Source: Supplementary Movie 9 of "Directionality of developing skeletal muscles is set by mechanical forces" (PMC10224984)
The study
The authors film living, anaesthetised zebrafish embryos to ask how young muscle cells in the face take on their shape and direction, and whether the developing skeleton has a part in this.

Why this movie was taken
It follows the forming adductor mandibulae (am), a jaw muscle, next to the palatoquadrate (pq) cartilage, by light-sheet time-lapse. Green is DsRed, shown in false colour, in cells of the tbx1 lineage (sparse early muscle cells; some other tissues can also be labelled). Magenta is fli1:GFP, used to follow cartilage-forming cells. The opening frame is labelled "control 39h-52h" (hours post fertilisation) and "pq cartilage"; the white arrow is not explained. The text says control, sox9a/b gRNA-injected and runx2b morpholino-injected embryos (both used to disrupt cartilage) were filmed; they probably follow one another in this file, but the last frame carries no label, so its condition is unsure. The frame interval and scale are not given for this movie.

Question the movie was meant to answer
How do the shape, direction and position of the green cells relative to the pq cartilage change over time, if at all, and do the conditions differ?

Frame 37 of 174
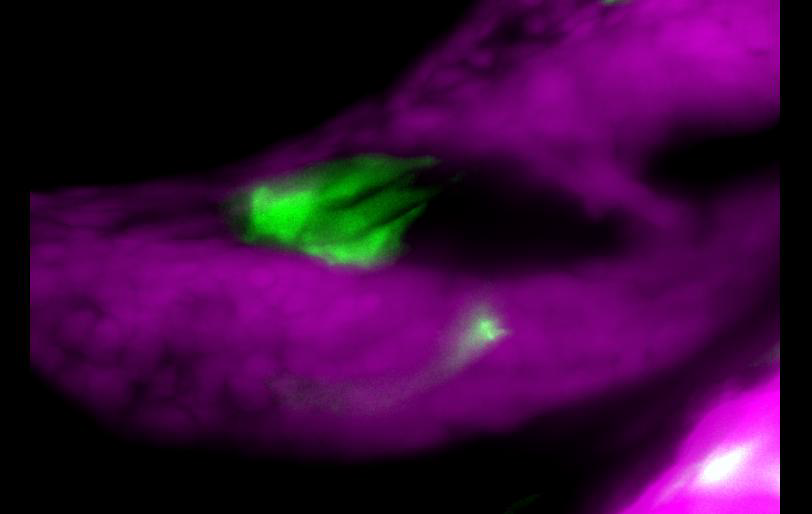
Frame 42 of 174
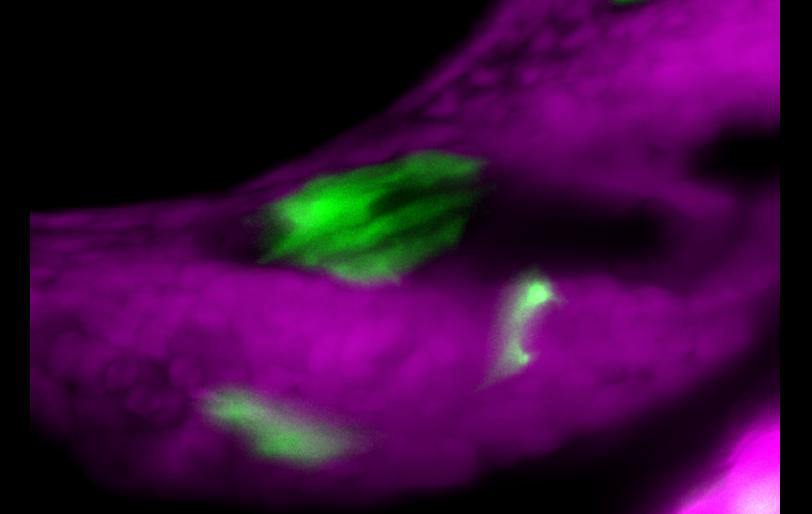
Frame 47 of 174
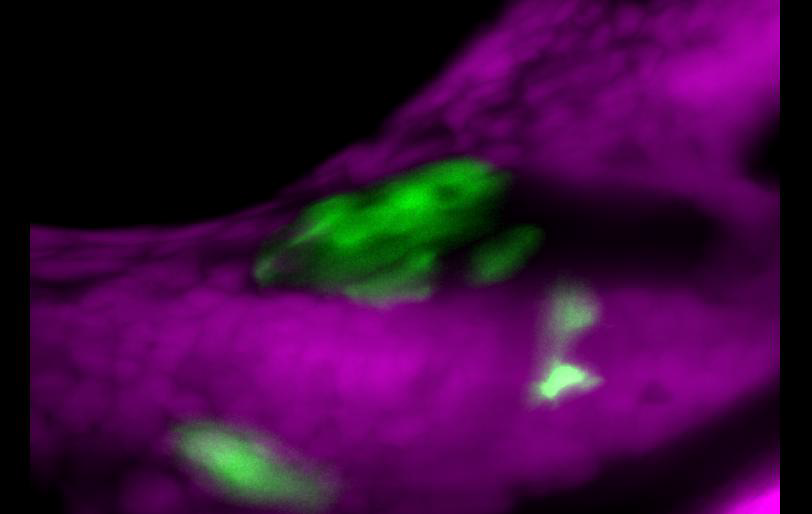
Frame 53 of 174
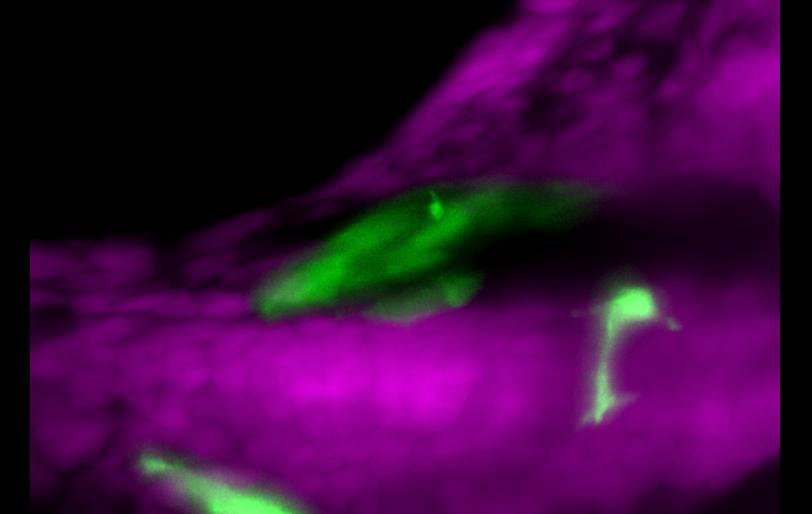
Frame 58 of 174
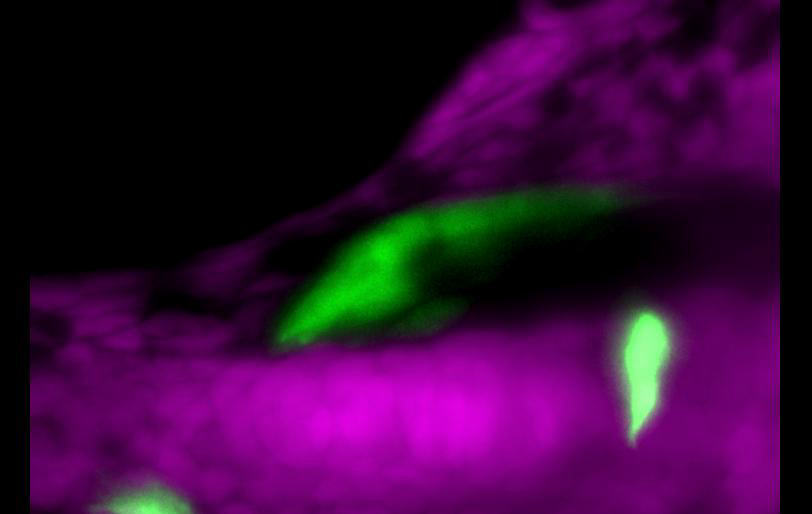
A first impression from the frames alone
One muscle precursor leaves the aligned bundle and collapses into a blebbed knot. The frames show a gap-side tip separating as a tilted oval (45-47), then a ragged, blebbed cluster with small fragments at the same place (50), with only a dim patch left by 53. No persistent second daughter is seen. Dying muscle precursors are not part of the expected story of elongation and alignment. Inference: a cell that loses lateral or end attachment may be removed, which would be a quality-control step refining the bundle. Division, plane loss and light damage remain possible.

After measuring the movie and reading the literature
A ragged knot beside a forming jaw muscle
In one control fish at about 48 hours, a ragged bright knot and then a small hollow ball appear where a muscle-lineage cell had been, but the movie cannot tell whether that cell died or another labelled cell passed through.

What would decide this cannot be run here: there is no death marker, no z-stack, and only one image every 15 minutes. There is one candidate event, in one control embryo.

In that embryo, labelled muscle precursors of the adductor mandibulae line up beside the palatoquadrate cartilage. In frames 45-48 an oval cell stands apart on the gap side. In frame 49 it is a thin bar reaching towards the bundle. In frame 50, at about 47.75 hpf, a bright lobed knot with a detached sliver lies there. In 51 and 52, which the first reader did not describe, there is a smooth ball with a dark centre; by 54 it is gone. Bright area falls from 1532-1898 to about 750 pixels while the peak rises. The knot has no excess fli1 signal.

The shapes are seen. That they are one cell is inferred. The authors picked a 10-15 um oblique slice by hand at each time, and the view changes just after the knot: background correlation drops to 0.58 from 0.83-0.87 in most neighbours. A dim remnant stays beside the knot. Two image scores, for sharp edges and for blobs, did not set the event apart from ordinary frames.

Brief bright bodies at the muscle are common in the paper's other movies, in 3 of the 5 opened. In movie 13, at 3 minute steps, a ragged object becomes compact and is gone in about 18 minutes while the muscle cells stay. Movie 14 control has a bright edge cell shedding round bodies, and movie 16 has several bright balls. In movie 17 control none appears inside the bundle, though bright bodies pass its tip. None is a proven death.

I therefore give death of the edge cell about 40% and a passing labelled cell about 40%, with slice effects and division sharing the rest. Division is least likely: a dividing cell in movie 14 is smooth and leaves two visible daughters. The idea that lost attachment removes cells as quality control is untested; attachment was not resolved.

The paper does not mention the event in the text, Fig. 4, review file or supplement text searched; Supplementary Fig. 5 counts nuclei at 81 hpf and cannot address single-cell loss. The nearest paper opened, PMC4553390, shows shrinking, blebbing zebrafish neurons cleared within 20-30 minutes after UV injury. What is left as new is at most one unproven example in muscle.

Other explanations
1. A mobile DsRed+ cell, perhaps a leukocyte, passing or carrying debris: about 40%. FOR: in movie 13, at 3 min steps, a ragged object at the muscle's edge becomes compact and is gone within about 18 min while the muscle cells remain; comb-like teeth in one frame suggest movement during the scan, so raggedness need not be blebbing; bright bodies come and go in movie 16 and past the tip in movie 17 and in main 22 and 32. AGAINST: the movie 13 object is about 7 um and the main ball about 5 um; the main ball barely moves in 51-52; the oval vanishes at the same time. Identity as leukocyte is inferred; no marker.
2. Division with daughters out of the slice: about 8%. FOR: muscle cells do divide here (movie 14, frames 42-57). AGAINST: rounded dividing cell is smooth and large with two daughters visible; the frame 50 lobes do not fit.
3. Oval leaves the slice and an unrelated body enters, or motion distortion: about 12%. FOR: hand-chosen slices, view change at 50-51. AGAINST: 49-50 registers well (0.85) and neighbours in 50 look smooth.

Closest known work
PMC4553390 (opened): zebrafish spinal neurons killed by UV shrink and bleb, and microglia take up debris within 20-30 min; motile microglia average 1.5 um/min. Same: shrinkage, blebbing and clearance on a similar time scale in a living zebrafish. Differs: neurons, induced death, annexin and phagocyte markers. Left as new: at most one unproven example beside an untreated jaw muscle. PMC10224984 (source, opened): same movie, event not reported. PMC5962599 and PMC2270811 (search abstracts only): tbx1 reporter cells in the heart field; head muscle anatomy. Five searches found no report of single jaw-muscle precursors dying live; they cover titles and abstracts only.

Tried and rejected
Repeated frames at the event: rejected, 45-53 are distinct. Saturation of the knot: rejected, peak 235. fli1+ vessel cell: not supported. Edge-sharpness scan and blob score: neither separates the event from ordinary frames, so neither is used as support. Tracking the oval through 51: unreliable after the view change. Comparing conditions: not done; sox9 and runx2b segments hold other labelled bodies and are single embryos.

